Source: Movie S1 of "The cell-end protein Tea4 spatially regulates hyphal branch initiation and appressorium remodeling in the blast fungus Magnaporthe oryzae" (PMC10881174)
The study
The authors use live-cell fluorescence imaging and gene deletion to ask what the cell-end marker proteins Tea1 and Tea4 do in hyphae and in the appressorium, the specialised infection cell that the fungus forms at the end of a germ tube grown from a spore (conidium).

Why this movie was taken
It follows appressorium morphogenesis in a Δtea4 mutant, which lacks the SH3 domain protein Tea4. In other fungi, Tea4 relatives are important for formin-mediated actin assembly. Green is Tea1-GFP, a polarity marker; magenta is Lifeact-RFP, which labels F-actin. Conidia in water settle on cover glass in imaging chambers. There is a single two-colour panel, shown inside a 3D bounding box; the paper's Z-series were taken at 0.25 µm steps. There are 31 frames and the printed clock runs from 0 to about 15 h, so roughly 30 min per frame if evenly spaced. What clock zero corresponds to is not stated. Scale bar 3 µm. No wild-type cell is shown alongside.

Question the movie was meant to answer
Without Tea4, where are Tea1 and F-actin found as the appressorium develops, and how does their organisation change over time?

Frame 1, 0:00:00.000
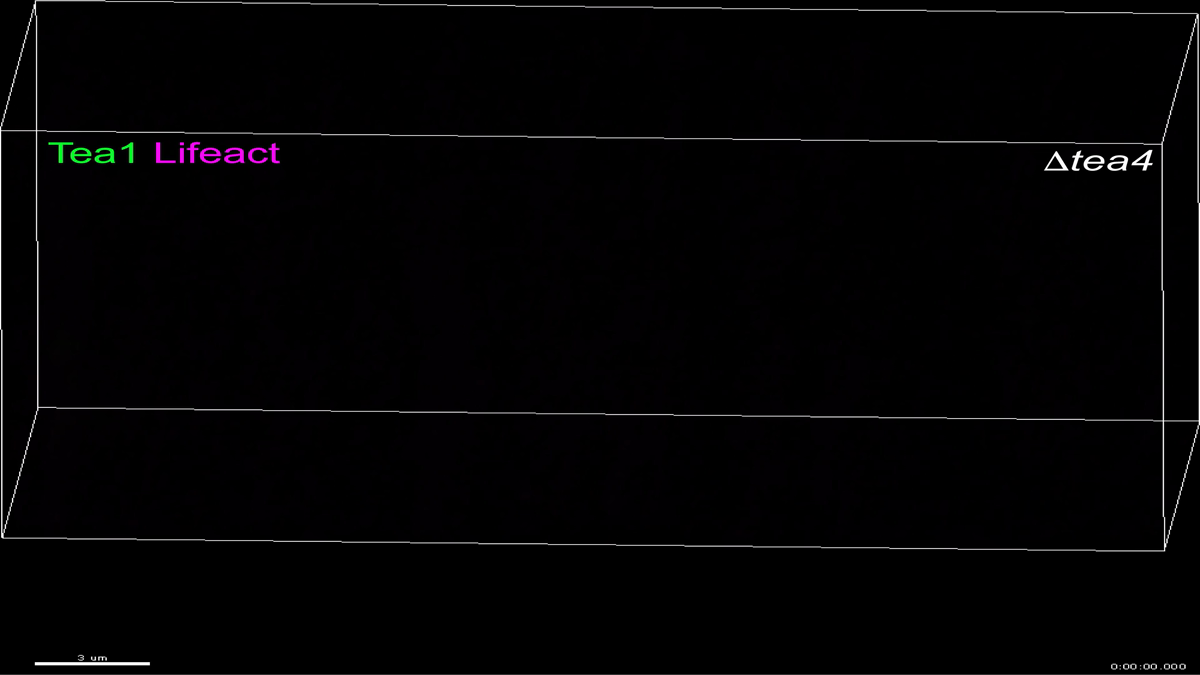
The blast fungus infects by turning the tip of a germ tube into an appressorium. A conidium sticks to a hard surface and sends out a polarised tube, whose tip then stops elongating, swells into a dome and is walled off by a septum. From other work, the mature dome becomes melanised, builds glycerol turgor, and directs that pressure through a basal pore, where septins and a ring of F-actin stiffen the cortex and polarity is re-established for the penetration peg. Tea1 marks polarised cortex, and in *M. oryzae* it has been reported at the pore. In fission yeast, Tea4 links Tea1 to the formin For3, so that actin cables assemble at the chosen site. Deleting *TEA4* therefore asks whether Tea1 and F-actin still find their places, and whether actin still forms ordered structures.

At clock zero, the imaged volume contains no recognisable Tea1-GFP or Lifeact-RFP structure: no tip cap, actin patches or cell outline. Most likely the germ tube has not yet grown into this small volume, or its tip has not begun to swell here. Expression too weak to detect is also possible, so this emptiness cannot yet be read as a Δ*tea4* defect.

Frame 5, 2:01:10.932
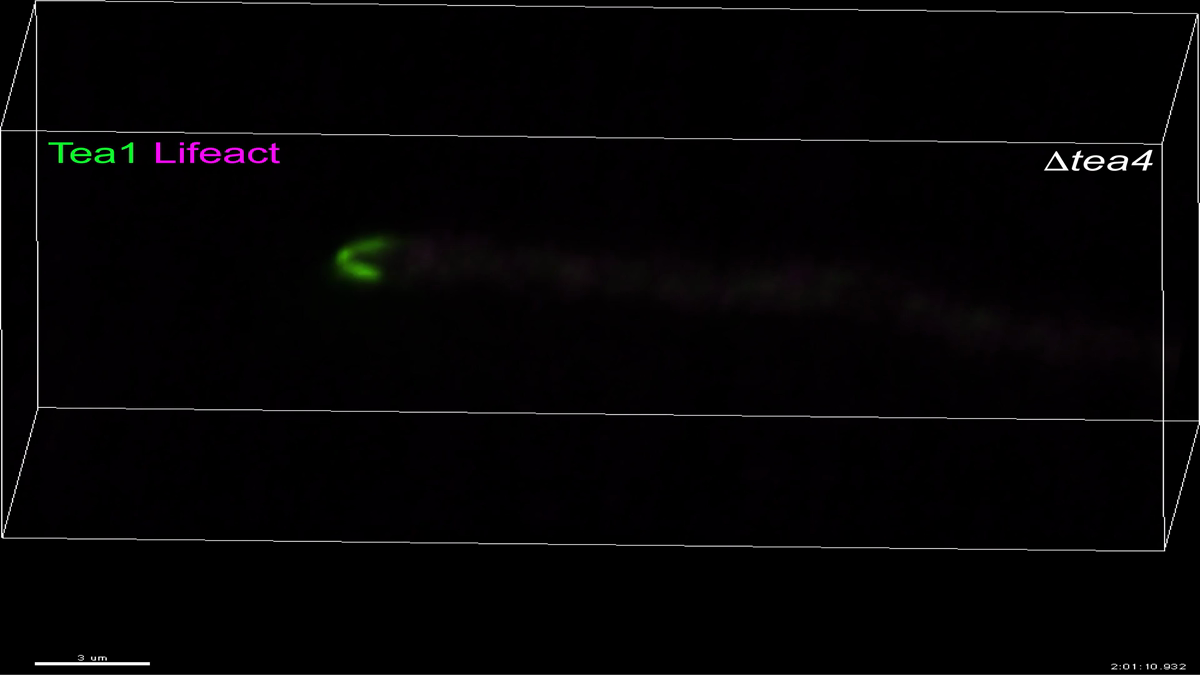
The germ tube is still in polarised tip growth, and Tea1 finds and stays with its growing apex without Tea4. The tube enters the volume by about 30 min and extends steadily, adding about 7 µm in each half-hour by the scale bar. Tea1-GFP forms a hollow cap that hugs the apical cortex and advances with it, while little lines the older flanks. The tube therefore keeps renewing Tea1 at the new apex. In other fungi, microtubule plus ends deliver Tea1 and a membrane anchor holds it there, a route that could work without Tea4.

Lifeact-RFP is only faint and mottled along the tube, with no distinct apical actin. Extension at this rate probably still relies on some actin-guided secretion, so the weak signal may reflect low labelling or sparse cables; wild type would be needed to judge. The apex has not swollen, so appressorium formation has not visibly begun. The tube's arrival supports the first explanation for the initially empty volume.

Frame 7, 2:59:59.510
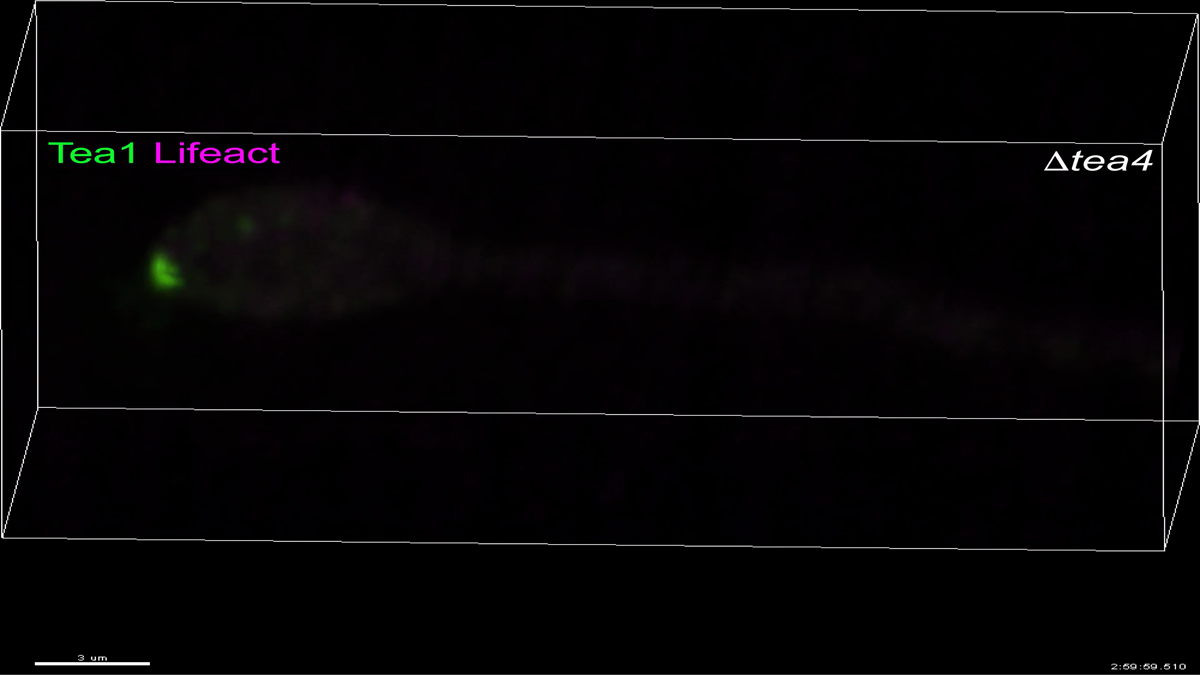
The germ tube has stopped elongating and begun to make an appressorium, so the switch from tip growth to swelling does not require Tea4. The apex advances about 4 to 5 µm to 2:30, already widening behind the tip, but less than 1 µm by 3:00, while the swollen region reaches roughly 3.5 µm across, still tapering into the narrow tube. New wall and membrane are therefore probably being added around much of the swelling rather than mainly at the apex.

Tea1 does not spread with this expansion. Its cap breaks up and contracts to a compact patch at the old apex, leaving one weak spot and faint mottling over the body. Tea1 thus still marks the former growth site after surface expansion has moved beyond it, perhaps because it remains anchored there or is still delivered by microtubules. Lifeact-RFP stays dim and patchy, with no ring or cables resolved. At this early stage, that alone does not show an actin defect.

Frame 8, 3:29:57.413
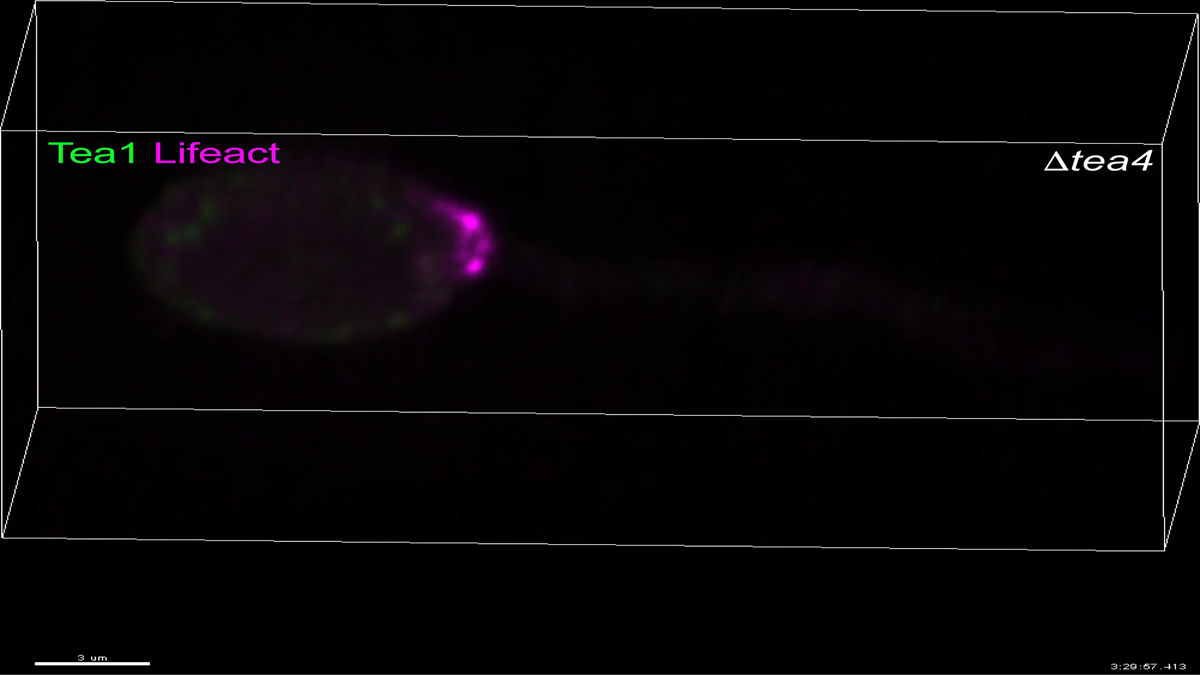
The swollen cell is now probably being partitioned from its germ tube. Lifeact-RFP reports a strong new F-actin assembly at the neck: two bright foci joined by fainter strands across about 1.5 µm, with a short extension along one flank of the body. This fits a cytokinetic actin ring seen obliquely, though clustered patches are possible and the septum itself is unlabelled. If it is a ring, its formin can be activated without Tea4. Its brightness also shows that the reporter can label dense actin here, making low labelling a weaker explanation for the earlier dim signal.

Meanwhile, Tea1 loses its compact patch at the old apex, leaving weak spots scattered around the cortex and none concentrated at the neck. The body widens from about 3.5 to nearly 5 µm and rounds at its front, so expansion continues without a concentrated Tea1 site. Tea1 has probably been released from its apical anchor or turned over as tip polarity was dismantled; whether this needs Tea4 in wild type cannot be judged here.

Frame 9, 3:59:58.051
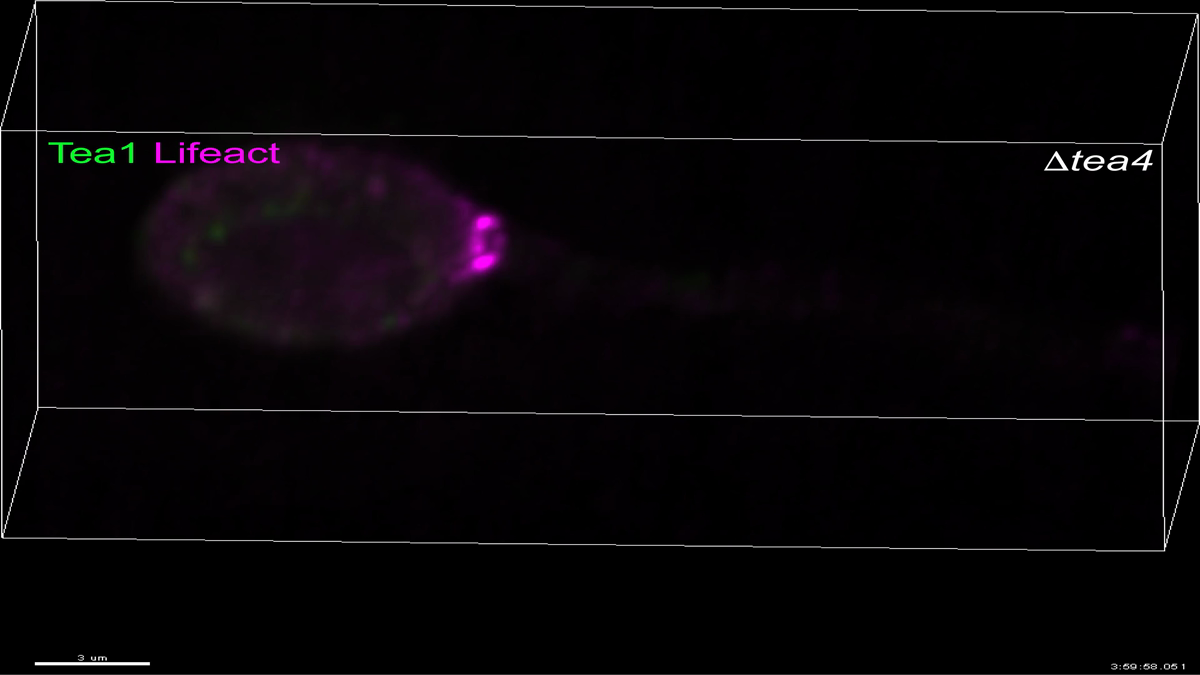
The F-actin assembly at the neck persists and looks more like a ring: two bright Lifeact-RFP foci are joined by strands on both sides of a dimmer centre, as expected for a hoop seen obliquely. This strengthens the cytokinetic-ring reading and weakens that of clustered patches, so ordered actin can probably form here without Tea4. The foci remain about 1 µm apart, so closure is not evident over 30 min. In *Neurospora*, ring assembly takes about 7 min and ingrowth a further 5 to 6 min (PMC4011870); this ring may be slow, stalled or retained around a pore, and septum completion cannot be judged.

The body widens from about 5 to 5.6 µm, with little change in length, so expansion is slowing but not over. Lifeact-RFP rises modestly around its cortex, with a few small patches that may be endocytic actin. Tea1 remains in weak, rearranged spots, some forming a loose arc within the outline, perhaps near the edge of the base. Neither protein yet marks a pore, and Tea1 does not collect at the neck.

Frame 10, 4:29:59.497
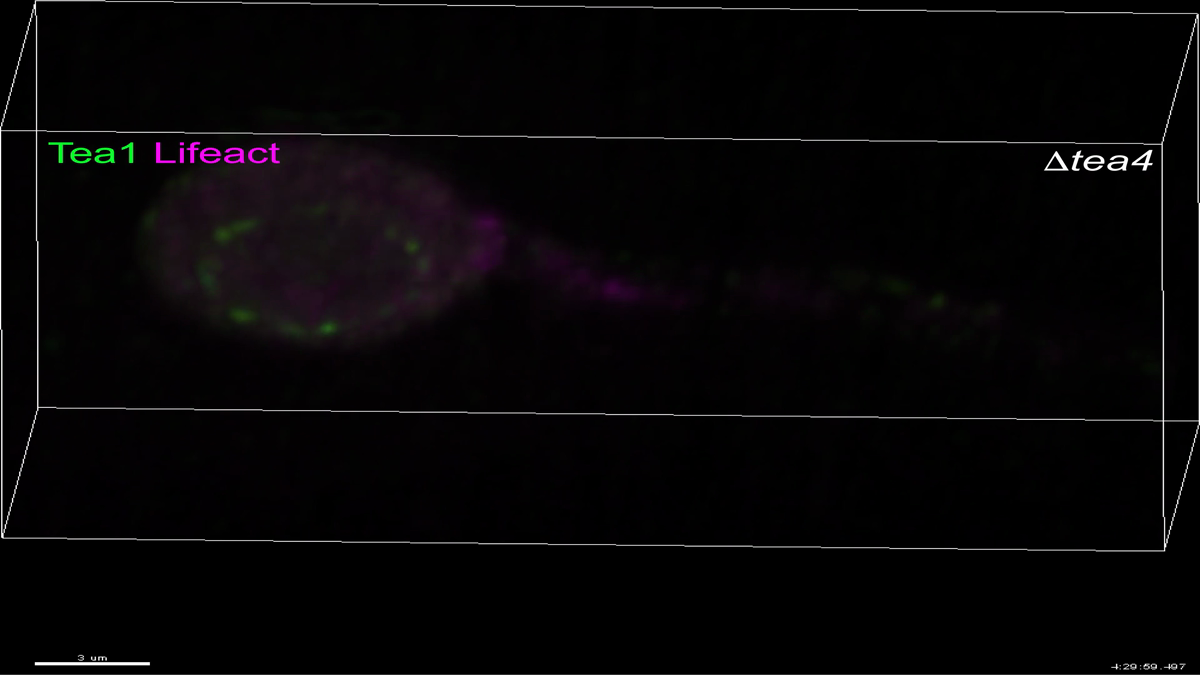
Tea1 is being reorganised into a ring in the swollen cell, so it can adopt this pattern without Tea4. The loose arc of spots has become a broken ellipse of brighter Tea1-GFP puncta, nearly 6 µm along its long axis and inside the cell outline. Its displacement within this tilted view fits the basal cortex, so it probably marks the edge of substrate contact or the early pore margin. Puncta may gather there by microtubule delivery or cortical capture. Lifeact-RFP forms no matching ring, so Tea1 placement does not visibly depend on a dense actin ring, nor has it yet organised one.

At the neck, F-actin has largely disassembled, leaving a dim patch about as wide as the former ring. Such a transient assembly supports cytokinesis, although constriction was not captured and septum completion remains unproven. Faint Lifeact and Tea1 spots appear in the germ tube, so Lifeact has not simply bleached everywhere. The body barely changes size, so expansion has nearly stopped.

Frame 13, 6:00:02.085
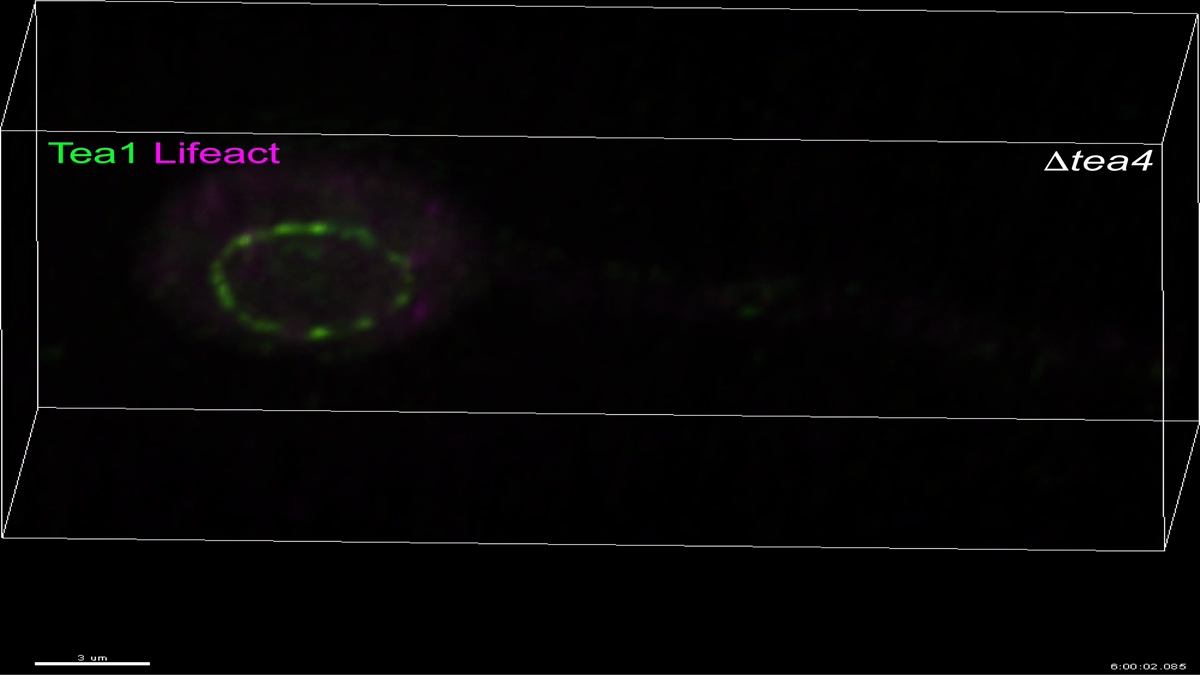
Tea1 is consolidating into a stable ring, so without Tea4 the cell can still define and maintain a circular cortical domain at what is probably its base. By 5:00 the scattered puncta have joined into a nearly continuous, beaded ellipse. It tightens gradually, from nearly 6 to a little over 5 µm along its long axis, mainly in similar steps to 5:30 and 6:00, while the body does not shrink to match. This favours a pore margin over the edge of substrate contact. Tea1 is probably recruited between the first puncta and held by a cortical scaffold, perhaps septins, which are unlabelled here.

F-actin does not follow this order. Lifeact-RFP patches gather along one arc of the ring at 5:30, touching Tea1 at one spot from which a faint strand runs into the ring's interior, but they have largely dispersed by 6:00, leaving small foci outside it. Actin can therefore assemble nearby without staying there, as expected if Tea4 helps Tea1 engage a formin, though wild type may also lack an actin ring at this stage. The neck assembly is gone by 5:00, and the germ tube's transient actin patches by 6:00.

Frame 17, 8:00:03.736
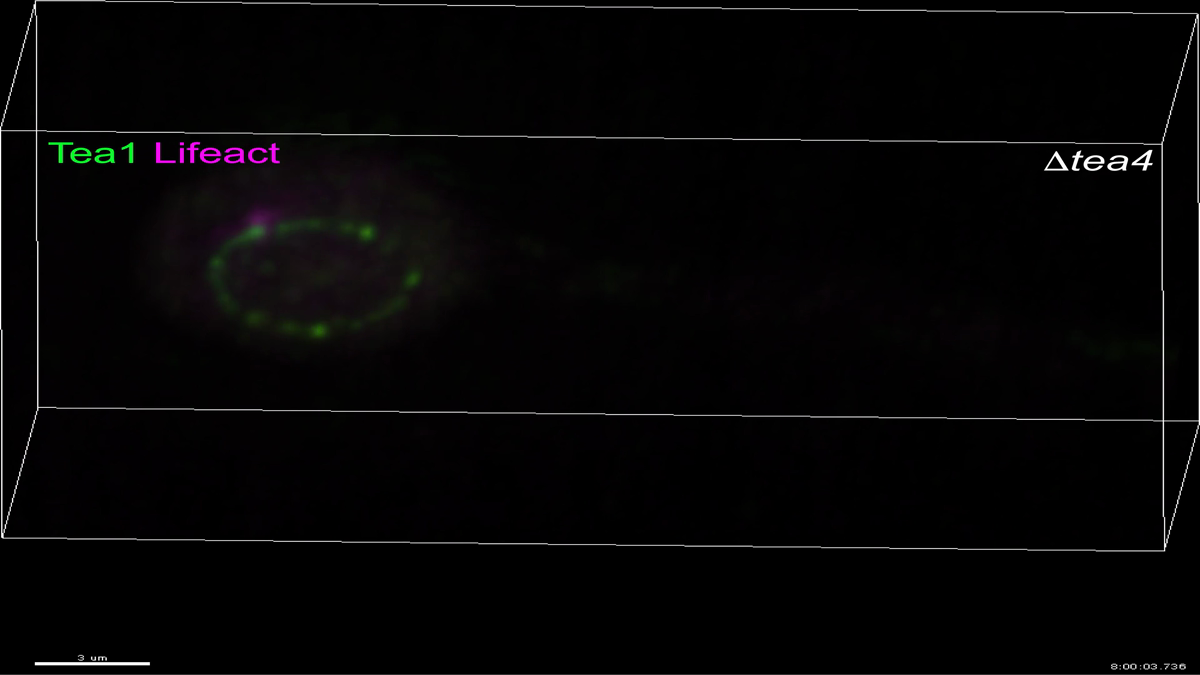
The appressorium holds its Tea1 domain at a fixed size while F-actin assembles only briefly and in local patches. The Tea1 ring stays a little over 5 µm along its long axis for two hours, so the tightening seen earlier has stopped. Its puncta shift and merge from frame to frame, suggesting that Tea1 exchanges or moves on a more stable scaffold. By 8:00 Tea1-GFP is dimmer, through turnover or bleaching, and a gap of over 1.5 µm has opened on the neck-facing side; one time point cannot show whether this is lasting.

Lifeact-RFP touches the end of the ring away from the neck at 7:00, clusters about 1 µm outside the ring at 7:30, and by 8:00 remains as one patch against the Tea1 arc. This repeats the earlier local, short-lived contact without spreading around the ring. A bright actin focus also appears far back in the germ tube at 7:30 and is gone by 8:00. It is drawn out along the tube rather than across it, so it looks more like a short bundle or merged patches than a septal ring. The strain can therefore still assemble and label dense F-actin, making reporter loss an unlikely reason for the missing actin ring. Wild-type timing remains the missing comparison.

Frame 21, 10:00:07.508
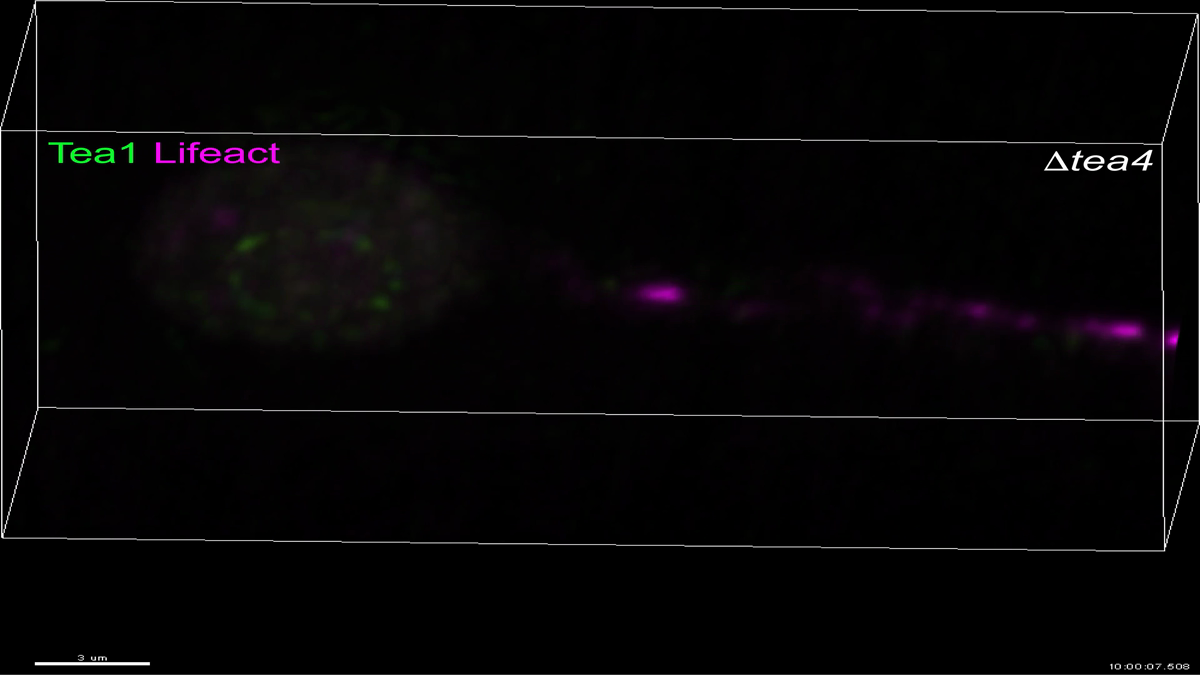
The Tea1 domain at the probable pore is narrowing again and losing Tea1. The gap at 8:00 was transient, because puncta refill it by 8:30 and a largely continuous ring is back by 9:00. The ring's long axis then shrinks from about 5 µm to 4.4 µm by 10:00 while the body does not, so the earlier tightening had paused rather than ended. By 9:30 the ring is separate beads and by 10:00 faint fragments amid diffuse mottling, as if Tea1 is leaving a contracting scaffold, though bleaching may contribute.

Lifeact-RFP briefly touches one arc at 9:00, with other patches near the cortex, and still builds no ring. Instead, strong F-actin appears between 9:30 and 10:00 in the germ tube, as elongated foci about 1 µm long and weaker patches along its length. The actin pool is clearly competent, so what is missing is its organisation at the ring. This burst may reflect cytoskeletal rearrangement as the tube degenerates, since in *M. oryzae* conidia and germ tubes undergo autophagic death, but cables or patches in a live tube are also possible.

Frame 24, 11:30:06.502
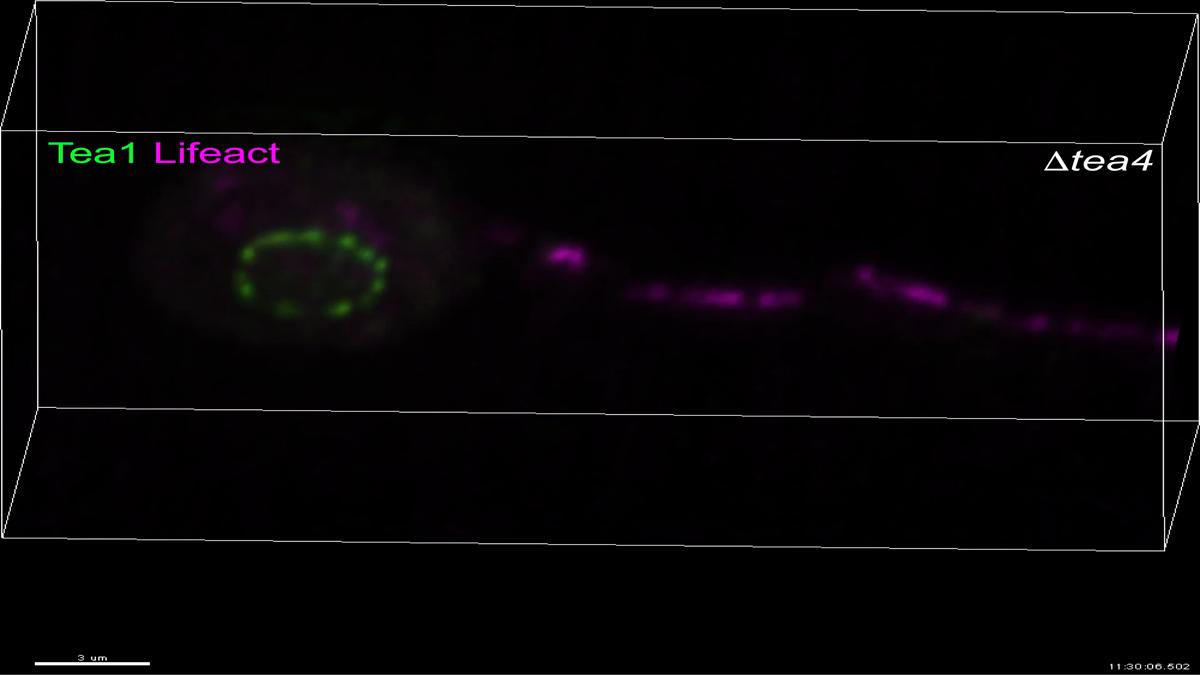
The cell reloads Tea1 onto its narrowing ring, so the fading at 10:00 was neither lasting nor mainly bleaching. Dim arcs at 10:30 link up by 11:00, and by 11:30 Tea1-GFP forms a bright chain of about ten beads, as bright as at 6:00, while the diffuse mottling over the body has faded. Tea1 probably returned from a dispersed pool, or was newly delivered, to a scaffold that had kept its place; Lifeact-RFP over the body also dips and recovers around 10:30, so imaging may exaggerate the swing. The ring's long axis falls from about 4.4 to 3.9 µm, mostly by 10:30 and little afterwards, so narrowing is slowing. The pore domain can thus be rebuilt without Tea4.

Lifeact-RFP patches again sit just outside one arc, on the neck-facing side, without spreading around the ring. In the germ tube, the earlier foci largely fade by 10:30, except one at the far end, then F-actin reassembles into streaks along the tube, the longest an interrupted run of about 4.5 µm. These could be bundles or cables, implying Tea4-independent assembly, or patches lined up in a collapsing tube.

